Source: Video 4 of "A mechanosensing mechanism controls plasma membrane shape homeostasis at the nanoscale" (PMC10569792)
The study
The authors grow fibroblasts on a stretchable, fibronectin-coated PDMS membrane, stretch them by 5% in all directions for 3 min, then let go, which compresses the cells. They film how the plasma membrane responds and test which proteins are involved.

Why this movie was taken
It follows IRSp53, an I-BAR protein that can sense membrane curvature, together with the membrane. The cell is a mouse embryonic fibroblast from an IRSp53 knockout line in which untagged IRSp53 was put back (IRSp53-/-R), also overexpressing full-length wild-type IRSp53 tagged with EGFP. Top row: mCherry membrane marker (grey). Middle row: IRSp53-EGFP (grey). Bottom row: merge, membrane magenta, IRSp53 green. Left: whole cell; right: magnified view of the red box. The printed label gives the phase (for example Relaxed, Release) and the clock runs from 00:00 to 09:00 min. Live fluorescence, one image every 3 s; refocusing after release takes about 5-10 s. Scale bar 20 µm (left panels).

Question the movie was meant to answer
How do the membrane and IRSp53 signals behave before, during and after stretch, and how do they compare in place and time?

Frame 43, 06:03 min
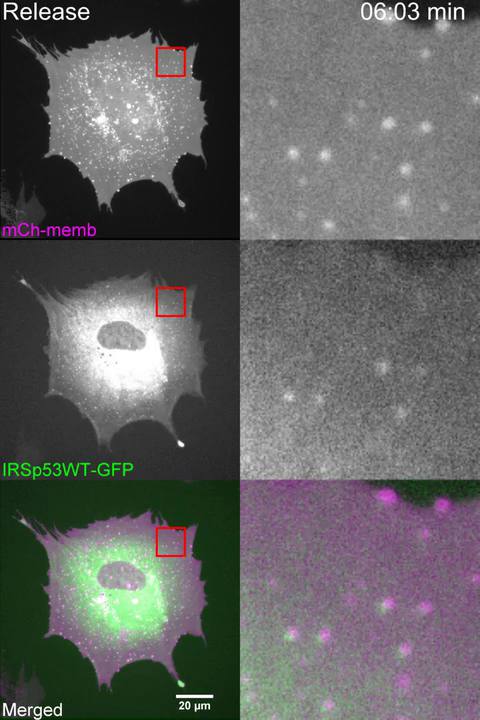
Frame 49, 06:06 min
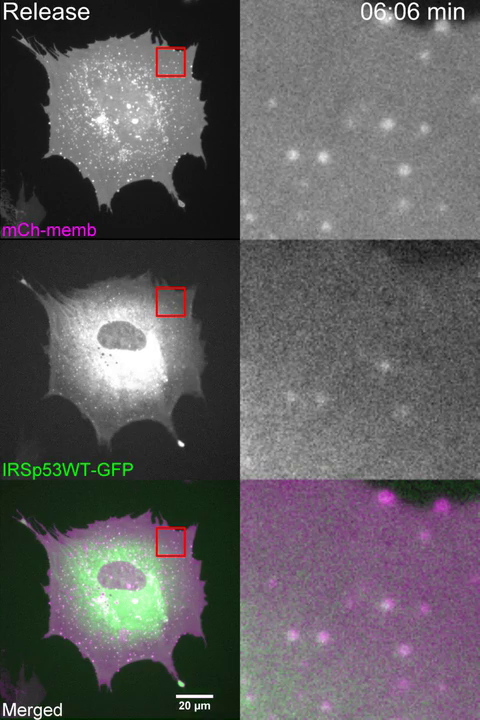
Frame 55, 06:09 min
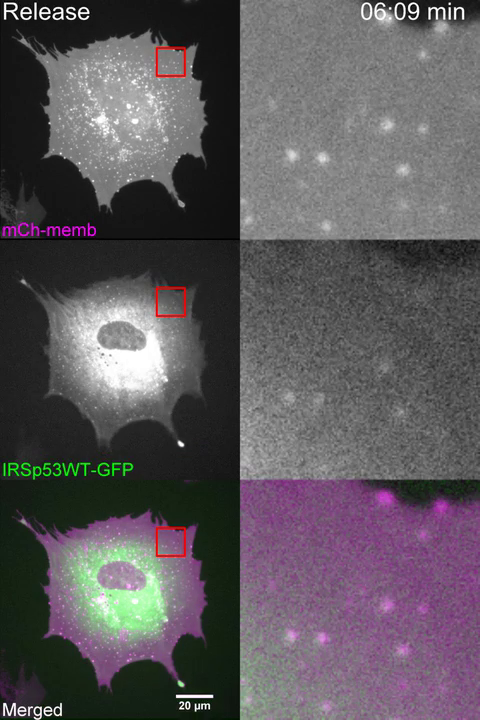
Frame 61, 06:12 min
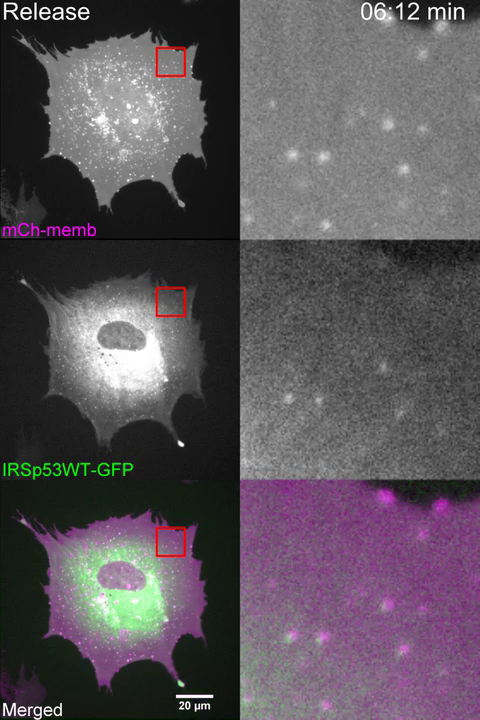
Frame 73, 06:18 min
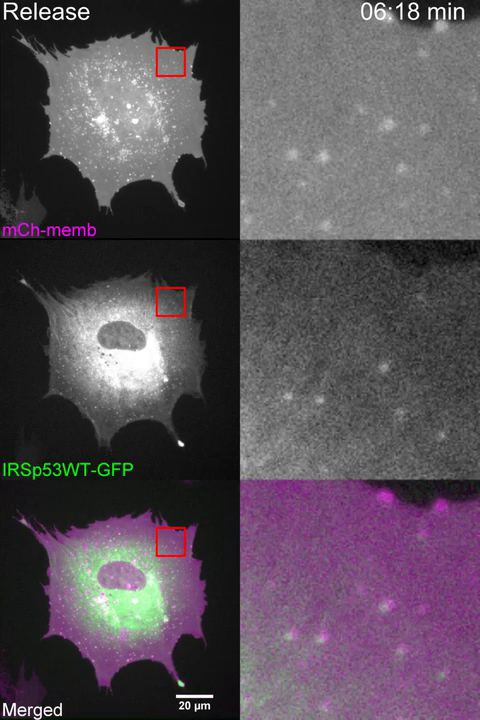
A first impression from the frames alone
A new deformation appears after release is over, while the cell is taking membrane back. Frames: a membrane spot that is weak at 06:12 is distinct at 06:15, and its IRSp53 sharpens at 06:18, while an older small fold about 1 µm away fades out. Passive buckling should make folds at release, not 10-15 s later during net flattening. Inference: surplus membrane may flow sideways and collect at a new site, the older fold may have moved, or local actin or IRSp53 may start a protrusion. It is also the only site in the magnified region where arrival of both signals is caught in time.

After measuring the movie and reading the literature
One membrane bump forms late, beside a fading one
In one filmed cell, one new membrane bump appeared about ten seconds into the post-release film, about 1.2 µm from a fading bump, and its IRSp53 signal lasted longer than at all seven early bumps measured; what caused it was not tested.

What caused this bump could not be tested, and no clean second case was found in five other movies. The claim is therefore about one site in one cell.

When a stretched fibroblast is let go, its surplus membrane buckles into small bumps that it then flattens. The first reader noticed one bump that seemed to arrive after buckling was over. It did.

At the new site neither membrane nor IRSp53 exceeds background at 06:00-06:06. Membrane is clear at 06:12 (z = 6.2) and strong at 06:15 (z = 7.8); IRSp53 is clear at 06:15 (4.3) and stronger at 06:18 (6.8). A wider aperture is also empty at first, so the bump was probably not just out of focus. The neighbouring bump fades from 31 to 6.5 units meanwhile. At 06:12 both are separate maxima about 1.2 µm apart, so the old one did not slide across.

The new bump then elongates, keeps its membrane signal for about a minute, dims, brightens again near 08:00 and goes. Its IRSp53 takes 132 s to fall below half, against 12-81 s at seven of seven early bumps. This differs from the simple decay of a passive buckle. I infer, at about 0.4, a small active protrusion or ruffle-like fold formed while membrane is slack. There is no actin channel here, and three seconds is too coarse to say which signal leads.

Several measurements weigh against a special event. Membrane and IRSp53 spots exist in the relaxed cell, and one of three stretched images also holds a membrane maximum of similar size to the new spot at 06:12. Six images before release cannot give the ordinary birth rate. Hand-over from the old bump has little support: bumps are so dense that a random point has about a 0.4 chance of lying this close to one. Video 5's large late spot re-forms where one had faded; Video 2 is crowded with spots present before stretch; Video 9 has one weak candidate; Videos 3 and 14 show none.

The source paper counts bumps at time zero and follows their decay. Its Fig. 3E shows this very field, but by my estimate the crop ends short of the late site. Earlier work with the same assay reports ATP-dependent "reservoir rearrangements" during resorption (PMC4490354), and its movie, which I could not see, may show such births. What is left as new is small: one tracked late birth where IRSp53 gathers and outlasts the membrane signal.

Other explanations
1. Ordinary turnover of membrane spots unrelated to release: about 0.35. For: a membrane spot near (137,144) in all three relaxed images, IRSp53 near (172,114) in two, a membrane maximum of 16 in one of three stretched images; IRSp53-only spots of about 20-21 at other late sites. Against: no membrane spot above threshold in the other two stretched images or in the sampled images from 08:30 on. Six pre-release images cannot give a birth rate.
2. Membrane handed over from the dying neighbour: about 0.12. For: intensities cross. Against: with 19 early spots, a random point lies within 19 px of one with chance about 0.4 (inference); only 1 late birth accompanies the loss of 17-19 spots.
3. Old fold relocates: about 0.03; both present at 06:12.
4. Already present but out of focus, or drift/display artefact: about 0.03; aperture empty at 06:00-06:06. Defocus was tested only from 06:00; the 5-10 s before is unfilmed.
5. Vesicle beneath the membrane: about 0.07. Long-lived elongated IRSp53 argues against it; not excluded.

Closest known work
NEAREST, opened (passages): PMC4490354 (Kosmalska 2015), same stretch-release assay; formation passive, resorption active within about 2 min, and "dynamic reservoir rearrangements that occurred during their resorption" stop with ATP depletion. Same: folds rearrange during resorption. Left as new: one separately tracked late birth, with IRSp53 on it for about 2 min. Its Supplementary Movie 6 was not seen and may already show such births.
PMC10569792 (source, opened): IRSp53 gathers on release-formed folds and supports flattening. Differs: here the fold is late and IRSp53 persists.
PMC2682576 (opened, passages): I-BAR-induced filopodia, and a suggestion that IRSp53 helps generate initial deformation. No mechanical release.
PMC4381785, PMC9579038 (abstracts only): curvature-sensitive ArhGAP44 limits filopodium initiation; filopodium initiation needs release of membrane tension.

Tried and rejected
Relocation: rejected by simultaneous detection. Defocus from 06:00: rejected by aperture test. Drift: measured on four anchors. Repeat: not found cleanly, 0 of 5. Automatic zoom registration failed late in the main movie (19 px) and in Video 5 (14 px), so late automatic counts are unreliable, including those in favour. Whole-cell count: 10 of 124 peaks flagged late, but crowded vesicles at about 0.54 µm per pixel and two with relaxed signal above 10 mean it is not used as a rate. Proximity as evidence of transfer: weak by chance estimate. Order of arrival: not resolved. First registration script crashed, redone. My first draft wrongly said stretched images hold no comparable membrane spot; one of three does.

